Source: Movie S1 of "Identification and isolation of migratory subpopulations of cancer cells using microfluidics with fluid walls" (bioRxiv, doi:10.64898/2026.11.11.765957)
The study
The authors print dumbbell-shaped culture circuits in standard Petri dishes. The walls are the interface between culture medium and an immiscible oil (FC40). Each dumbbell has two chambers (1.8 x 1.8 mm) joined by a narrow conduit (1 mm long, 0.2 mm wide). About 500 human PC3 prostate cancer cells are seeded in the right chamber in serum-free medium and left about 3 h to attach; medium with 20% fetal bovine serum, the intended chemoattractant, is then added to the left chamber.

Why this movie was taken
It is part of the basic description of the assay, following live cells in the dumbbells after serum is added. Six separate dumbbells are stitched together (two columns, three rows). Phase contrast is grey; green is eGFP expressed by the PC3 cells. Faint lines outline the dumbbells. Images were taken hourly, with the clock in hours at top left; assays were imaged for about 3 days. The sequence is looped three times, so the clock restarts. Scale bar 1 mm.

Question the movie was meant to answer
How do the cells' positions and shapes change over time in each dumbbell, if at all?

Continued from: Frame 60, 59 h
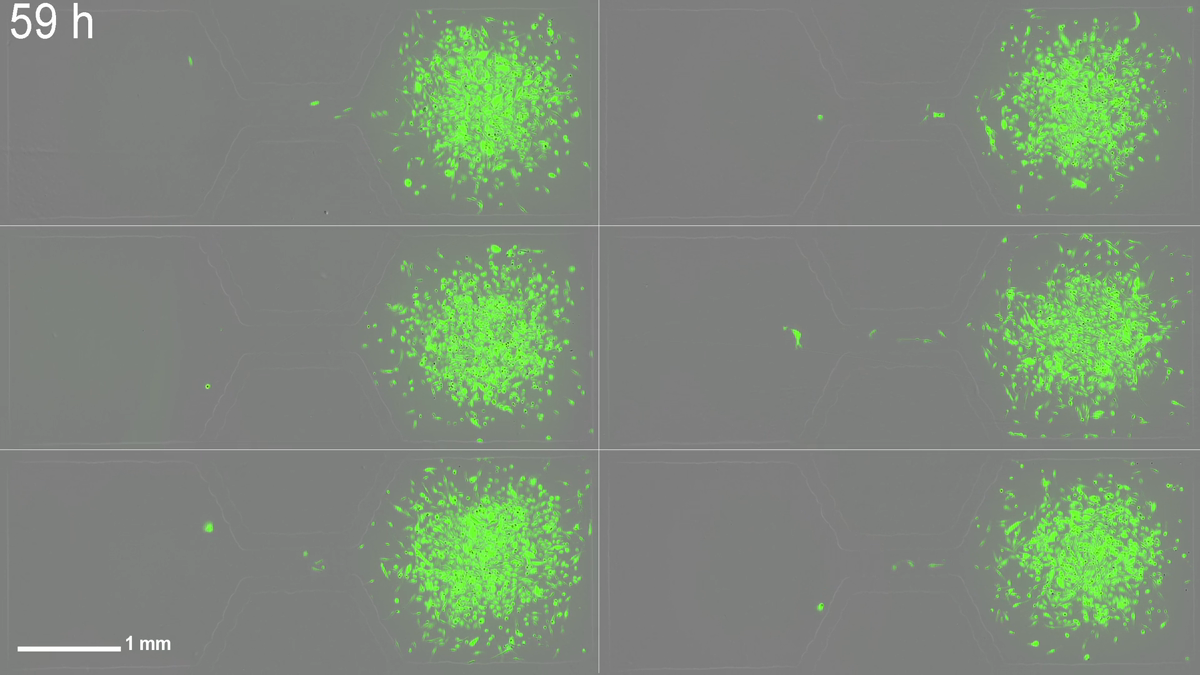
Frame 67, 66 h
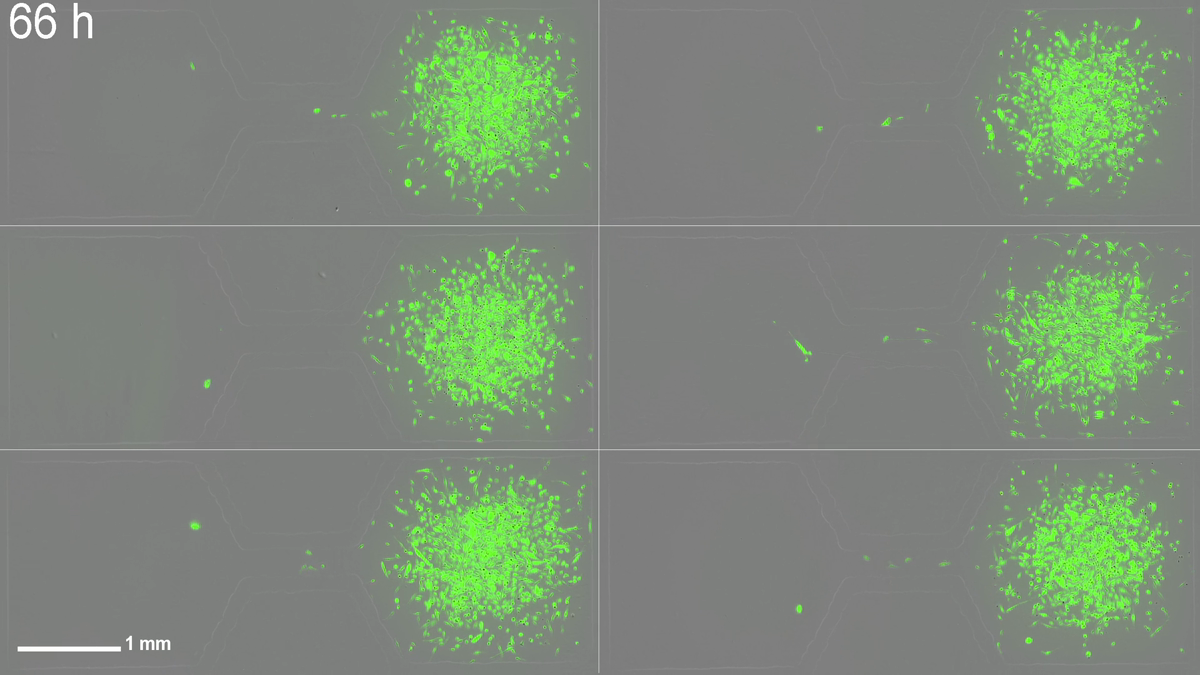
The PC3 patches stay nearly frozen, with edge cells typically shifting 3-5 µm per hour, while cells in the conduits split: some press on toward serum, others stall or reverse. The bright top-right cell gains about 0.5 mm in 7 h (roughly 70 µm/h), drawing out into a spindle as a thinner cell, once ahead of it, falls behind. The lead bottom-right follower advances by about 0.3 mm, but those at top-left and bottom-left hardly move. In the middle-right conduit the lead follower backs up by about 0.1 mm while a rear one advances, so confinement does not enforce one direction. Mixed directions at one site fit a weak cue, although cells may also differ in sensitivity. Fast cells beside an almost motionless population show that the arrest is not universal.

The middle-left pioneer fills out from a ring to a larger oval from about 62 h without dividing, so its rounding was also reversible, probably through renewed adhesion. The middle-right pioneer straightens into a long spindle but slips slightly back: stretching is not net travel. Its stretched front process has thinned to a thread and left a small eGFP-bearing piece ahead of the cell, probably a fragment torn off when the front stayed attached and the body pulled away. Both bottom pioneers move 0.1-0.2 mm deeper.

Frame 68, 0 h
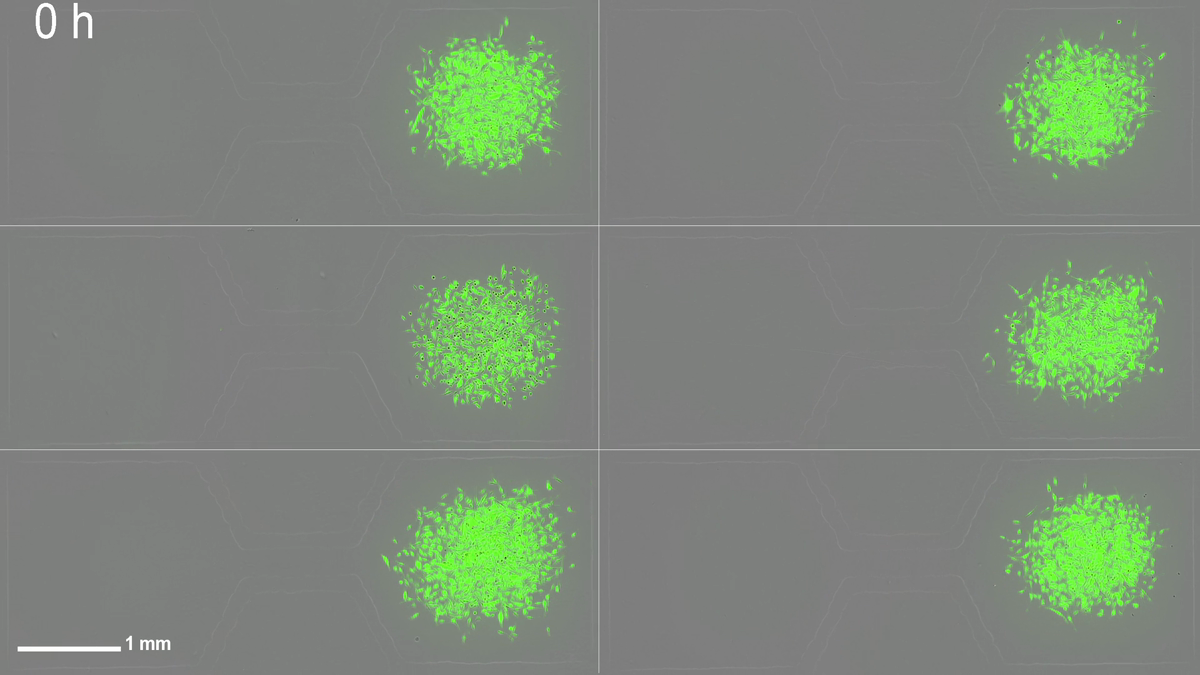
The recording has looped back to its start, so the PC3 cells have not retreated: this 0 h frame shows the original compact patches with empty conduits and serum chambers. Set against 66 h, it shows that scatter is the main response. Patches about 1.4 mm wide come to span roughly 1.9 mm as edge cells reach the far and side walls, while only a few cells per dumbbell take the conduit. Most of that spread happened in the first two days, before the patches came almost to rest. Serum probably raises motility in general, with weak guidance for some cells; release from crowding could also drive the spread, and no serum-free control is shown here.

Many bottom-left cells are elongated at 0 h but smaller, rounder and dark-centred at 66 h. Because they had barely moved for many hours, weakened adhesion or stress seems likelier than a wave of mitosis.

The patches also gain cell-covered area, by about 47% in the middle-left and 22-28% elsewhere. Divisions seen at the margins show that proliferation contributes, most clearly in the middle-left, but spreading contributes too and overlapping cells prevent a count.

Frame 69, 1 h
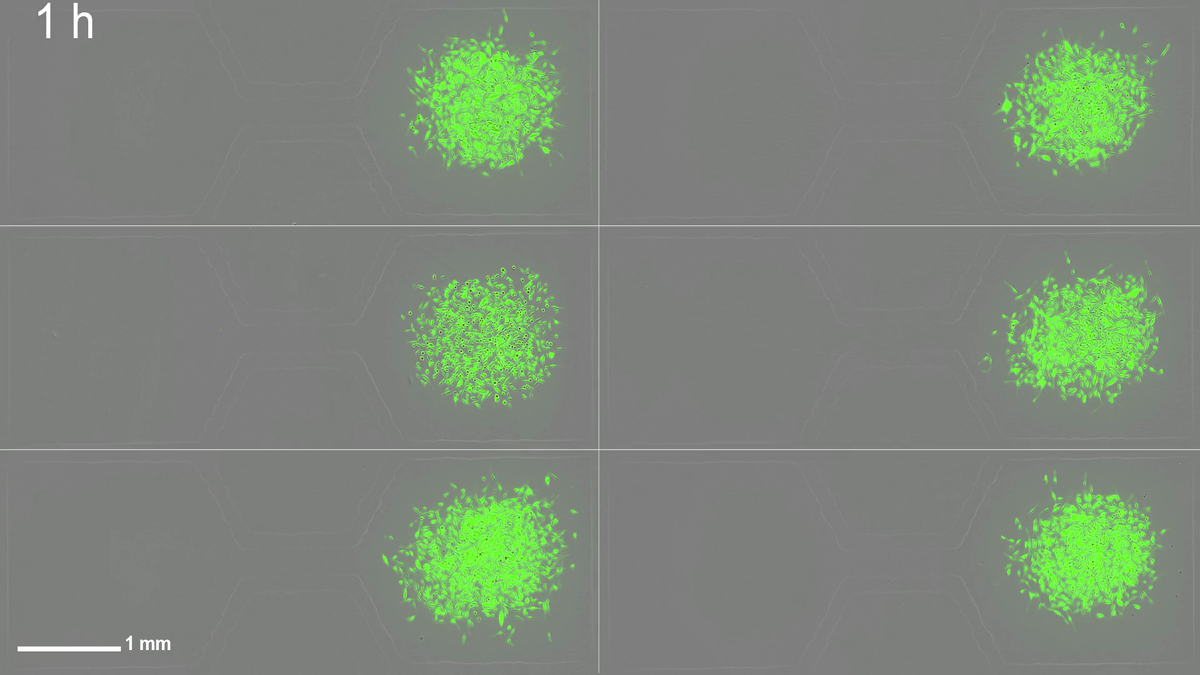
In this first hour of the replay, the PC3 cells change shape but barely travel: patch outlines shift by little more than a cell length, and conduits and serum chambers stay empty. The middle-left dumbbell shows what the shape changes mean. A dark-centred round cell at its margin becomes two-lobed within the hour, as a dividing cell does at cytokinesis, while an elongated edge cell on the side away from the conduit rounds up in place, as cells do on entering mitosis. About 20 other cells there stay or become round and dark-centred, far more than in any other dumbbell, so this patch probably starts with many cells near division, perhaps mixed with some that are still attaching.

Diffusion over the 1 mm conduit should take an hour or more for serum proteins, so little cue has probably reached the patches yet, unless unequal filling drove medium through the conduit, which can happen in such dumbbells (PMC11198392). Cells already rounding at 0-1 h must have committed to division before then. These early changes therefore more likely reflect settling and the cell cycle than a response to serum.

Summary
PC3 cells crawl individually, probably by actin-driven protrusion, integrin grip and rear retraction. Serum diffusing through the conduit could steer them, or simply raise motility.

At 0-1 h the cells form compact patches about 1.4 mm wide, with conduits and serum chambers empty. In the middle-left many cells are round and dark-centred; several at its margin divide within 5 h, and scattered divisions follow elsewhere (about 17 h bottom-right, 33 h middle-right). Edge cells scatter on all sides at about 20 µm/h while crowded cores hold their place. By 20 h lone pioneers occupy three conduits and two more cells wait near the mouths. Pioneers advance at roughly 35-100 µm/h, with one small cell reaching 180 µm/h. By 42 h every dumbbell has a pioneer in or beyond its conduit; by 50 h all six are out, and in the serum chambers they turn, stall or wander. From about 40 h the patches slow, and after 50 h their edge cells move only 3-7 µm/h, while a few conduit cells still travel fast. Patches span about 1.9 mm by 66 h.

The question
The movie answers this largely. Positions change in two phases: compact patches at 0 h loosen and send a few cells per dumbbell through the conduit by 42 h; then, between 40 and 55 h, most cells nearly stop, first in the bottom-left. Leaders are out in the serum chambers at 59 h, but most cells never leave the seeded chamber. Shapes also change, but individually: cells elongate, branch, form crescents, round up and divide or re-spread, clearest in isolated cells; packed patches hide most others. All six dumbbells show the same pattern with different start times, the middle-left pioneer being latest. Whether serum causes directed migration stays open, because outward scatter and conduit confinement could produce similar paths and no serum-free control is shown.

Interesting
1. Patch cells arrest together while some conduit cells keep crawling (the bright top-right cell makes about 70 µm/h at 59-66 h). The slowing is clear in all six dumbbells; its cause is a guess: spent medium, a lost gradient or crowding. Refreshing the medium at 40 h, with or without serum, and measuring pH and glucose would separate these.

2. Pioneers differ in size and speed. The small top-right one is the fastest, while the large middle-right and bottom-left ones start behind thinner cells, overtake them and travel at 35-75 µm/h. The large cells could be polyploid or simply high eGFP expressers. Confidence is moderate for the difference, low for the cause. DNA staining and tracking of many pioneers would test it.

3. Rounding has more than one meaning. Some round edge cells split into two within hours, whereas two pioneers round for about seven hours or more and re-spread undivided (middle-right about 45-53 h, middle-left about 55-62 h). The latter suggests reversible loss of adhesion or polarity, or a mitosis that failed. Imaging every few minutes with histone and paxillin reporters would distinguish these.

